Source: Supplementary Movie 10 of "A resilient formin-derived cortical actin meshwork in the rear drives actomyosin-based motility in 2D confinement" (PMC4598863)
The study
The authors study the formin ForA in the amoeba Dictyostelium discoideum. Formins are a family of actin-assembling proteins. They disrupt the forA gene in different genetic backgrounds and film how the cells move, either freely on glass or compressed under agar.

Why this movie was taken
It compares random migration of growth-phase cells lacking myosin II heavy chain (mhcA-, left panel) with cells lacking both myosin II heavy chain and ForA (mhcA-/forA-, right panel). Cells are on a glass surface in PB buffer, unconfined. Imaging is phase contrast with a 10x objective; there is no fluorescent marker. Coloured lines, circles and red numbers are an overlay from cell tracking; full track lines are already drawn in the first frame, and the colours and circles are not explained. The printed clock is min:s, 00:00 to 15:00; the methods give one frame every 10 s. The caption gives the scale bar as 10 µm, but this looks short for the size of the cells, so treat it as unsure.

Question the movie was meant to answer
Does the absence of ForA make any difference to how myosin-II-null cells migrate on an unconfined surface?

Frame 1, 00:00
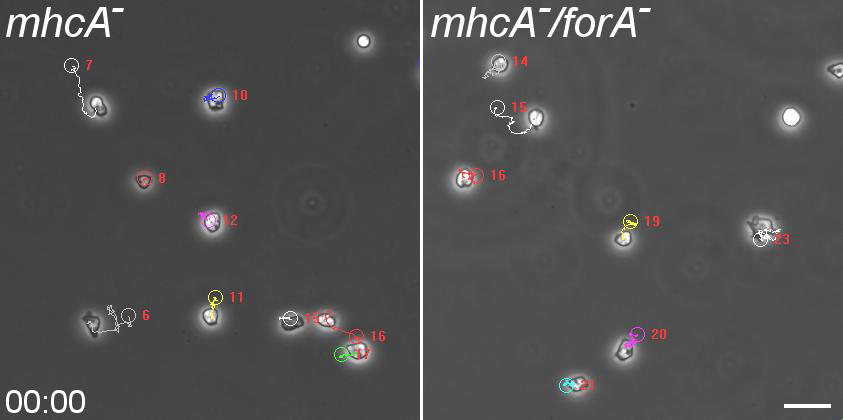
These are single Dictyostelium amoebae, which crawl by coupling two actin systems. At the front, Arp2/3-branched actin pushes out pseudopods; along the sides and rear, a cortex of actin and myosin II resists pressure, contracts and helps peel the tail off the surface. Both strains here lack the myosin II heavy chain, so they have no myosin II motor. From other work, such cells still migrate, but slowly and with poor rear retraction, relying on actin assembly and adhesion. ForA is one of three formins known to gather at the rear cortex, where their unbranched filaments help it withstand actomyosin contraction (PMC11524191). The double mutant therefore asks whether ForA still contributes to movement when myosin II cannot pull on its filaments and no agar squeezes the cell.

At the start, cells of both strains are mostly isolated and compact, without one long, stable leading edge. Bright halos suggest many are thick and only modestly spread; cells 6 and 15 (mhcA-) and cell 23 (mhcA-/forA-) look flatter and more irregular, probably from protrusions. One very bright, round, untracked cell in each panel is probably loosely attached or unhealthy. One frame cannot show speed, but the pre-drawn tracks, probably the coming paths, are mostly short and tangled in both strains, with a few longer ones (6 and 7 in mhcA-, 15 in the double mutant). Track 16 in mhcA- jumps in a straight line between two separate cells, so it is not one cell's path.

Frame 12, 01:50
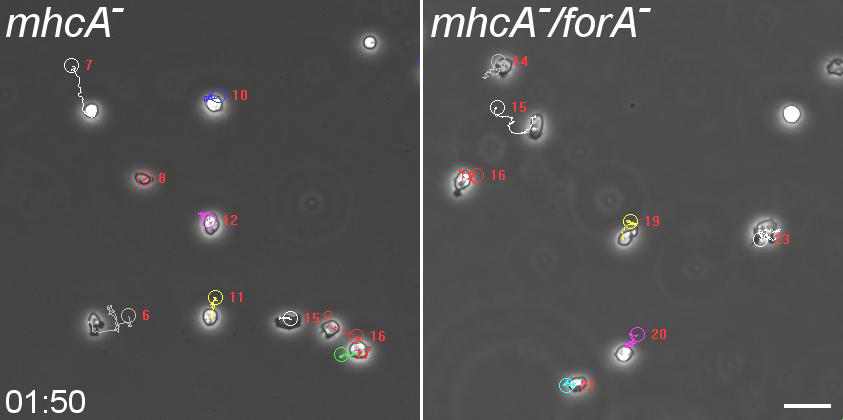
Over these two minutes, both strains remodel their outlines far more than they travel: most cells end within about one cell diameter of where they began. Actin assembly is evidently still driving protrusion without myosin II, but little of it becomes sustained movement, probably because front and rear are poorly coordinated. In the double mutant, cell 16 pushes out a pointed extension late on, cell 19 becomes two-lobed and cell 15 elongates, so losing ForA as well does not abolish shape change.

Cell 7 (mhcA-) first shifts along its drawn track, then by about one minute pulls in and becomes a bright, round body that nearly stalls. Cells 10 (mhcA-) and 20 (double mutant) also round up. The cells have probably thickened as protrusion and adhesion weakened, letting cortical and membrane tension round them without myosin II; early mitosis is possible but unproven. Cell 7's progress supports reading the tracks as coming paths. No clear strain difference shows yet.

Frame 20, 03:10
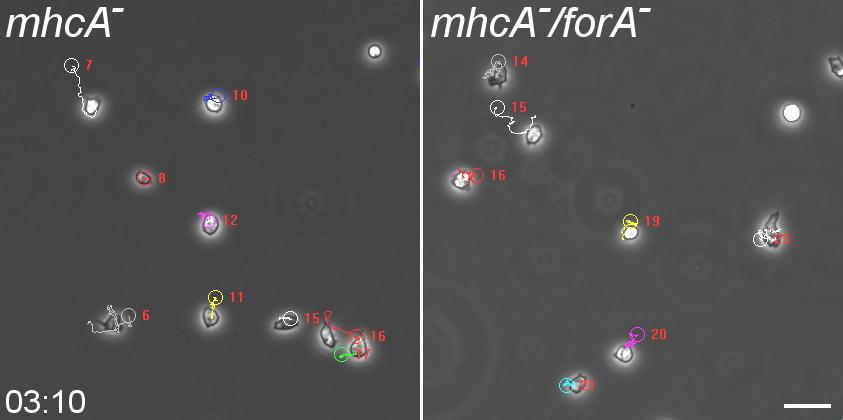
Cells of both strains keep switching between spreading and rounding, so their shape states look reversible, and travel stays small for most. In the double mutant, cell 19 completes a small step: between 01:50 and 02:30 its main body flows into the second lobe, and the cell recompacts there, about half a rounded-cell diameter from where it started. Contact under the lobe probably held while the trailing side let go, without myosin II or ForA. Cell 16 withdraws its pointed extension within about 30 s, then forms shorter points elsewhere, so retracting a protrusion requires neither protein; actin disassembly plus membrane and residual cortical tension probably suffice. Cell 23 builds a tapering projection, cell 14 pushes out a lobe and then several small points, while cell 15 compacts as it edges along its track.

In mhcA-, cell 6 flattens and advances about one cell diameter along its track, and the cell by the end of track 17 loses its bright, rounded form and spreads. Cell 7 regains an angular outline by 03:00, as does cell 20 in the double mutant, making mitosis less likely. The untracked round mhcA- cell slides without changing shape, suggesting passive drift of a poorly attached cell. Protrusion and retraction still look similar in both strains.

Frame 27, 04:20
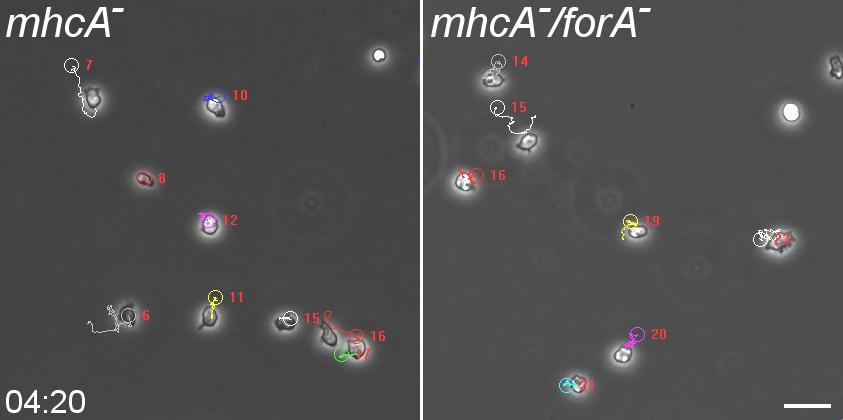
The double mutant completes another small crawling step. Cell 19 stays bright and round until about 03:40, then pushes out a pointed lobe on one side, and by 04:20 its body has shifted into that lobe, on from its 02:30 position. Actin assembly probably drove the lobe and new adhesion held it, so the trailing side could follow a second time without myosin II or ForA, again over only a fraction of a cell length. Other double-mutant protrusions fail: cell 16 grows and withdraws a point between 03:30 and 04:00, while cell 14 briefly extends a thin one. Cell 23 loses its tapering projection and spreads out a ragged edge with several small points, suggesting competing actin-rich sites. Cell 15 edges along its track.

In mhcA-, cell 6 moves a little more than one rounded-cell diameter, the clearest travel here, and cell 7 flattens and resumes moving; cell 10 forms a lobe. Cell 6 travels furthest, but one cell cannot establish a strain difference.

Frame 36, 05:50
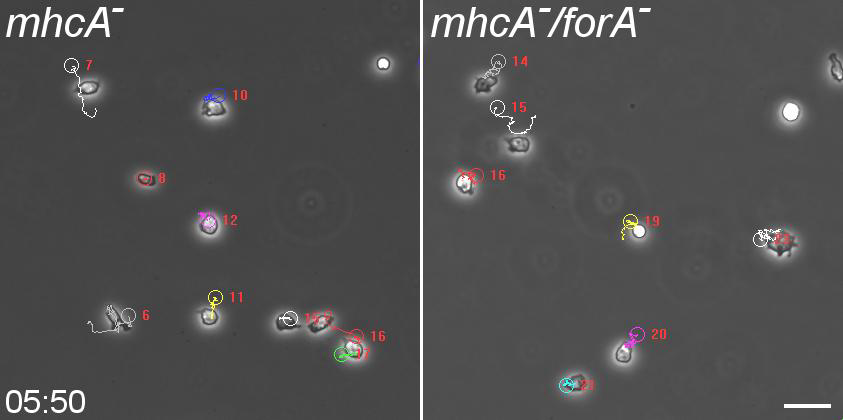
Double-mutant cells keep spreading and creeping, and in cell 15 small advances are now adding up. That cell moves a little further along its track, flattening as it goes, and is about two rounded-cell diameters from its start, so a slow, continuous creep is possible without myosin II or ForA. Cell 14 darkens and flattens first along one edge, around 05:00. That ragged, thin area then widens and the body shifts toward it, so actin-driven spreading probably leads and adhesion holds the gain. Cell 19 instead rounds up within about 20 to 60 s of its earlier step and then stalls as a bright ball. It keeps the position it gained, so what it lost was probably protrusion and spread contact. Cell 21 loses its bright centre by 05:50, probably as it begins to flatten. Cells 16 and 23 swap small points in place, without a dominant front.

In mhcA-, cell 11 draws in its tapered projection by about 05:00, again without myosin II. Cell 7 advances along its track, and cell 6 stretches and shifts, with part of its body lagging, as weak rear retraction would predict. The untracked round cell stops sliding at about 05:30, after drifting two diameters, so it has probably caught on the glass. By eye, step sizes overlap, so ForA loss still shows no clear effect.

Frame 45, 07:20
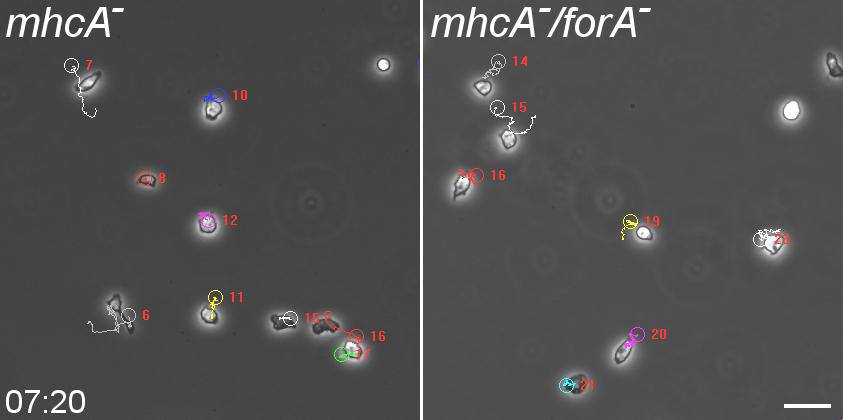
Double-mutant cells again switch between spread and compact states, and cell 19 shows that a rounded cell can restart. It is still a bright ball at 06:00, but a small point appears on one side by 06:20, lengthens by 06:30 and is taken in by about 06:50 as the still bright body shifts about a quarter of its width toward it. Actin assembly probably drove the point and contact held it, so the earlier stall was temporary; the body moved without flattening. Cell 23 goes the other way, losing its ragged edge by about 06:20 and ending bright and compact, without myosin II or ForA. Cell 21 becomes thin and dark, so spreading also continues without either protein. Cell 14 contracts, briefly forming a triangle. Cell 15 advances along its track while becoming more compact, so forward movement need not accompany flattening. Cells 16 and 20 elongate with little travel.

In mhcA-, cell 7 stretches into a spindle but barely advances. Cell 6 remains in two connected parts, consistent with a poorly released rear, although incomplete division by traction is possible. The strains still overlap by eye.

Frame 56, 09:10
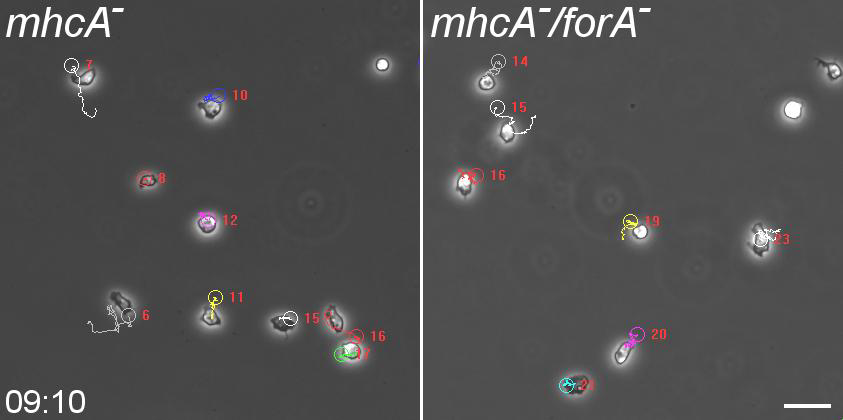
Double-mutant cells still build large protrusions, and cell 23 reverses its recent compaction. Dark, thin margin appears along one side by about 07:40 and widens by 08:00. By 09:10 the cell is stretched out with several lobes, its body shifted less than one cell diameter. Competing actin-rich sites probably spread the cell without giving it one lasting front. The untracked cell at the field edge grows two slender arms by 08:20, then keeps one long, thin arm while its body compacts, so slender extensions need neither myosin II nor ForA. Cell 19 loses its point by 07:40 and stays bright and round, so its restart did not last. Cell 16 shortens.

In mhcA-, cell 6 gathers its two parts into one bright body by 08:20, then flattens again by 09:10. This argues against the traction-mediated division suggested earlier and shows that a lagging part can be recovered without myosin II. Cell 7 shortens with little travel. Neither strain shows a sustained run here.

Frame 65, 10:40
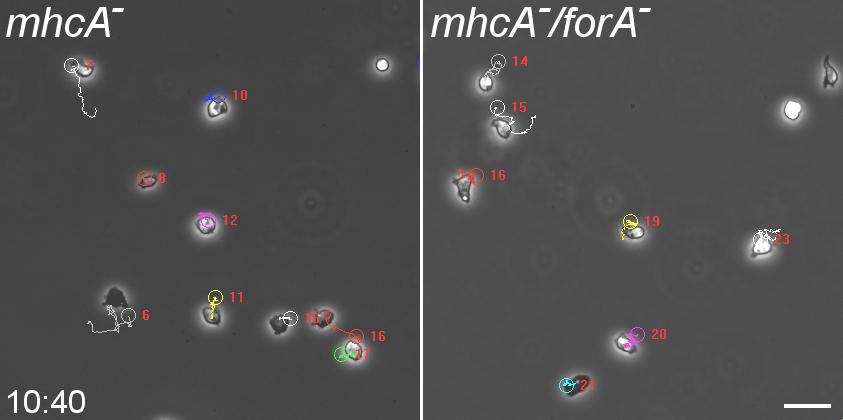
Double-mutant cells complete two more small steps, so the cycle of protrusion and body shift still works without myosin II and ForA. Cell 19 repeats its 06:00 to 07:00 restart: it is a smooth bright ball until about 09:40, a thin, dark protrusion appears on one side by 10:00 and enlarges by 10:20, and by 10:40 the body has elongated, dimmed and shifted toward it. Local actin assembly and new contact probably drive this pull-over. Cell 20 broadens at one end by 10:00 while the other tapers into a tail, which it withdraws between 10:20 and 10:40 as its body compacts toward the broader end. Weak adhesion and residual cortical tension probably suffice to free such a short tail. Cell 23 gathers its lobes into a compact body, cell 16 grows a tapering projection, and cell 15 edges along its track.

In mhcA-, cell 6 spreads into a thin, many-pointed sheet with modest travel, and cell 7 creeps forward. Step sizes still overlap by eye.

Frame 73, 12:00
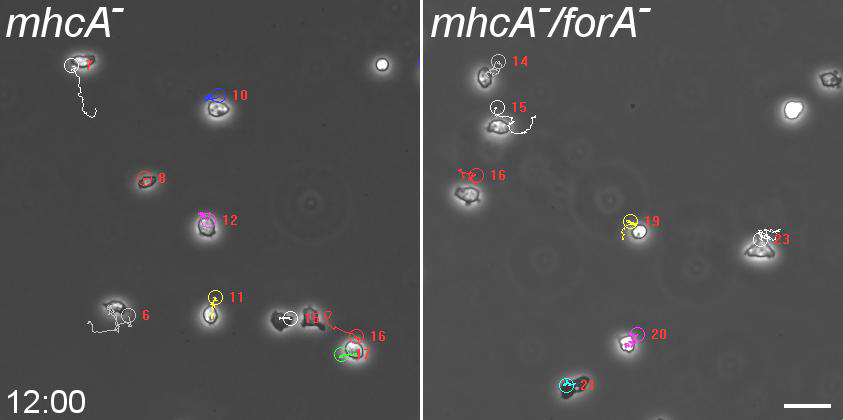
Cell 19 (double mutant) shows that a crawling step can be undone. Its body shifts a little further toward its new protrusion until about 11:10, then slides back as the cell rounds up, and by 11:50 it is a bright ball where it stood before the step. The new contact probably yielded before the old one did, unlike in its 02:30 and 04:20 steps, which held. Cell 16 uses its tapering projection productively: by about 11:40 the rest of the cell has gathered toward it, and by 12:00 the cell is a compact oval, shifted a fraction of its length that way. The untracked cell at the field edge keeps its long, thin arm until 11:50 but has lost it by 12:00. Such fast recoil probably reflects release of a weak contact under membrane and residual cortical tension, and it needs neither myosin II nor ForA. Cell 23 respreads along one ragged margin.

In mhcA-, cell 6 collapses its thin sheet between 11:00 and 11:20, trails a taper and draws it in by about 11:40, so its rear detaches late but successfully. Cell 11 rounds up, while the unnumbered cell between cells 15 and 17 flattens toward cell 15. Both strains still show the same start-stop behaviour by eye.

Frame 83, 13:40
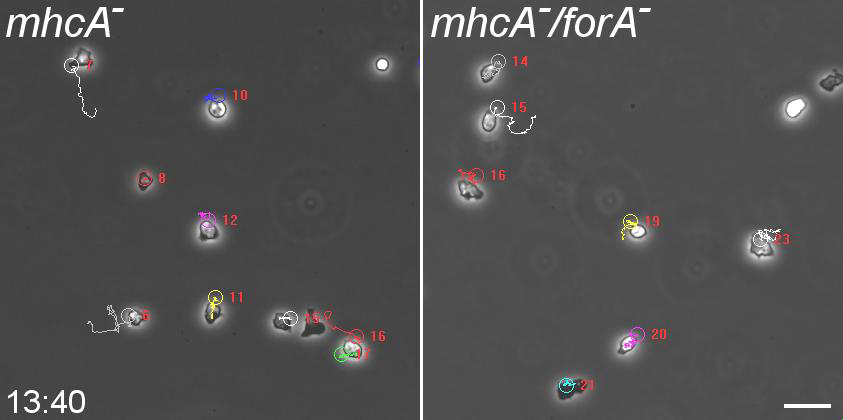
Cell 6 (mhcA-) shows a full crawling step in sequence, with a slow rear. A thin, dark front has spread out by 12:20 while the thicker, brighter body stays behind. The body still lags at 13:20 but has joined the front as one compact mass by 13:40, about one and a half rounded-cell diameters from where it began. Actin assembly probably advanced the front within some 20 s, while the rear, lacking myosin II, waited over a minute for its contacts to yield.

Double-mutant cells take similar but smaller steps. Cell 15 compacts and brightens around 12:50 to 13:10 as it shifts along its track, then dims and elongates in its new position; cell 14 creeps back toward where it began, undoing part of its earlier travel. Cell 16 stretches to one side by 13:10 and has shortened again by 13:40, while cell 23 pulls in its broad, ragged margin. Cell 19 stays a bright ball until 13:20 and is only slightly more oval at 13:40, perhaps starting another restart. The very bright untracked cell, round for most of the movie, has become tapered, so it is alive and probably partly attached.

Cell 11 (mhcA-) reverses its rounding. ForA loss still leaves no obvious mark by eye.

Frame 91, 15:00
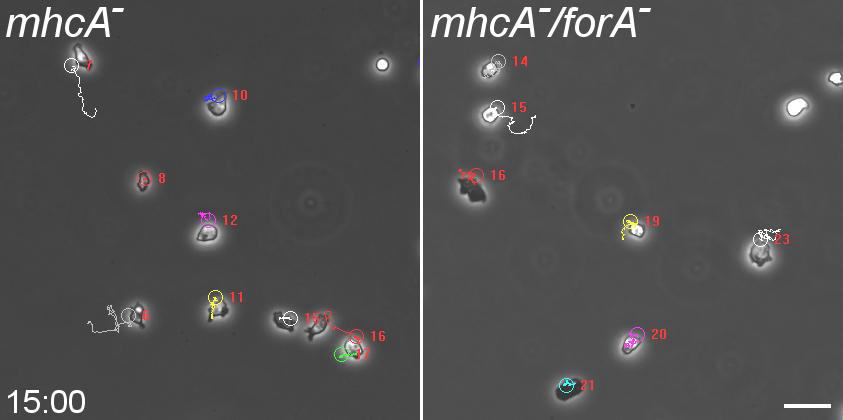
Double-mutant cells can still restart, but cell 19 again shows that a restart need not become a step. It flattens from a bright ball into a dark-edged, pointed cell by 14:10, holds that shape through 14:30, and is compact again by 14:50, almost where it began. Its new contacts probably failed to hold the gain, as after its 10:40 shift. Cell 16 instead spreads into a thin, dark sheet by 14:40 and keeps it, while cell 15 and the untracked cell at the field edge compact. The very bright untracked cell bends into an oval; it may be re-attaching or entering division, and the movie ends before that is settled. Actin-driven spreading and recovery therefore persist without myosin II and ForA.

In mhcA-, cell 7 stretches into a spindle, and cell 6 lengthens, then gathers a bright lump beside a thinner part, with little travel.

Over 15 minutes, both strains shuffle with overlapping step sizes, averaging about a quarter of a rounded-cell diameter per minute in each. ForA therefore appears largely dispensable here, perhaps because its role needs myosin II or confinement, but so few cells could hide a modest difference.

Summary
Dictyostelium amoebae normally crawl by combining actin-driven protrusion with a cortex in which myosin II helps pull in the rear. Both strains here lack that motor, and the double mutant also lacks ForA. Cells of both strains still extend and withdraw protrusions for 15 minutes, but mostly shuffle.

In the double mutant, cell 19 repeatedly leaves a bright, round state through a local protrusion. Its steps at 02:30 and 04:20 hold, but the shift at 10:40 is undone by 11:50, and at 14:10 to 14:50 it spreads and recompacts almost in place. Cell 20 withdraws a short tail by 10:40, and the cell at the field edge loses a long arm at 12:00. In mhcA-, cell 6 spreads its front by 12:20 but brings up its rear only by 13:40. Actin assembly probably powers protrusion, while weak adhesion, membrane tension and residual cortical tension allow recovery. Without myosin II, steps seldom join into runs. Cells 7 and 6 (mhcA-) and 15 (double mutant) are the exceptions, ending about three rounded-cell diameters away.

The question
The movie answers partly: it shows no clear effect of losing ForA on unconfined myosin-II-null cells. The farthest travellers in each strain end at similar distances, most others stay within about a diameter of their start, and average travel is about a quarter of a diameter per minute in both. Protrusion, rounding and tail recovery occur in both (04:20, 10:40, 12:00 and 13:40).

ForA is therefore not essential for this limited movement, but a modest change in speed or persistence could be missed among roughly eight cells per strain. No wild-type, forA- or compressed cells appear here, but the study's companion movies help. With myosin II present and no agar, three forA- cells end about 7 to 14 diameters away, against at most about 5 for four wild-type cells; related work also reports slightly faster unconfined migration after loss of ForA together with two sister formins (PMC11524191). Under agar, neither myosin-II-null strain travels, but the double mutant has ragged, protruding edges while mhcA- cells stay smoothly round. So ForA probably restrains unconfined movement mainly through myosin II, yet still supports a compressed cortex without it. Speeds from many cells and repeats are needed.

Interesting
First, individual cells favour different shape states. Cell 19 (double mutant) often returns to a ball, while cell 21 is bright and compact until about 05:00, then flattens and stays thin and dark from about 07:00 to the end. They may differ in adhesion or cell-cycle stage. I am confident of the contrast, not the cause; interference reflection imaging with a cell-cycle marker could test it.

Second, cell 19's protrusions sometimes yield lasting steps (02:30, 04:20) and sometimes reversed ones (10:40, 14:10). New contacts may have to outlast the cell's recoil. This is moderately supported by one cell; imaging actin and a talin marker during many restarts, or changing surface adhesiveness, could test it.

Third, cell size varies: cell 8 (mhcA-) stays much smaller than its neighbours, while cell 23 (double mutant) is large when spread. Uneven or failed division, known in myosin-II-null cells, could contribute, but spreading also alters apparent size. This is a guess; nuclear staining, volume measurements and lineage tracking would test it, and show whether size affects migration.

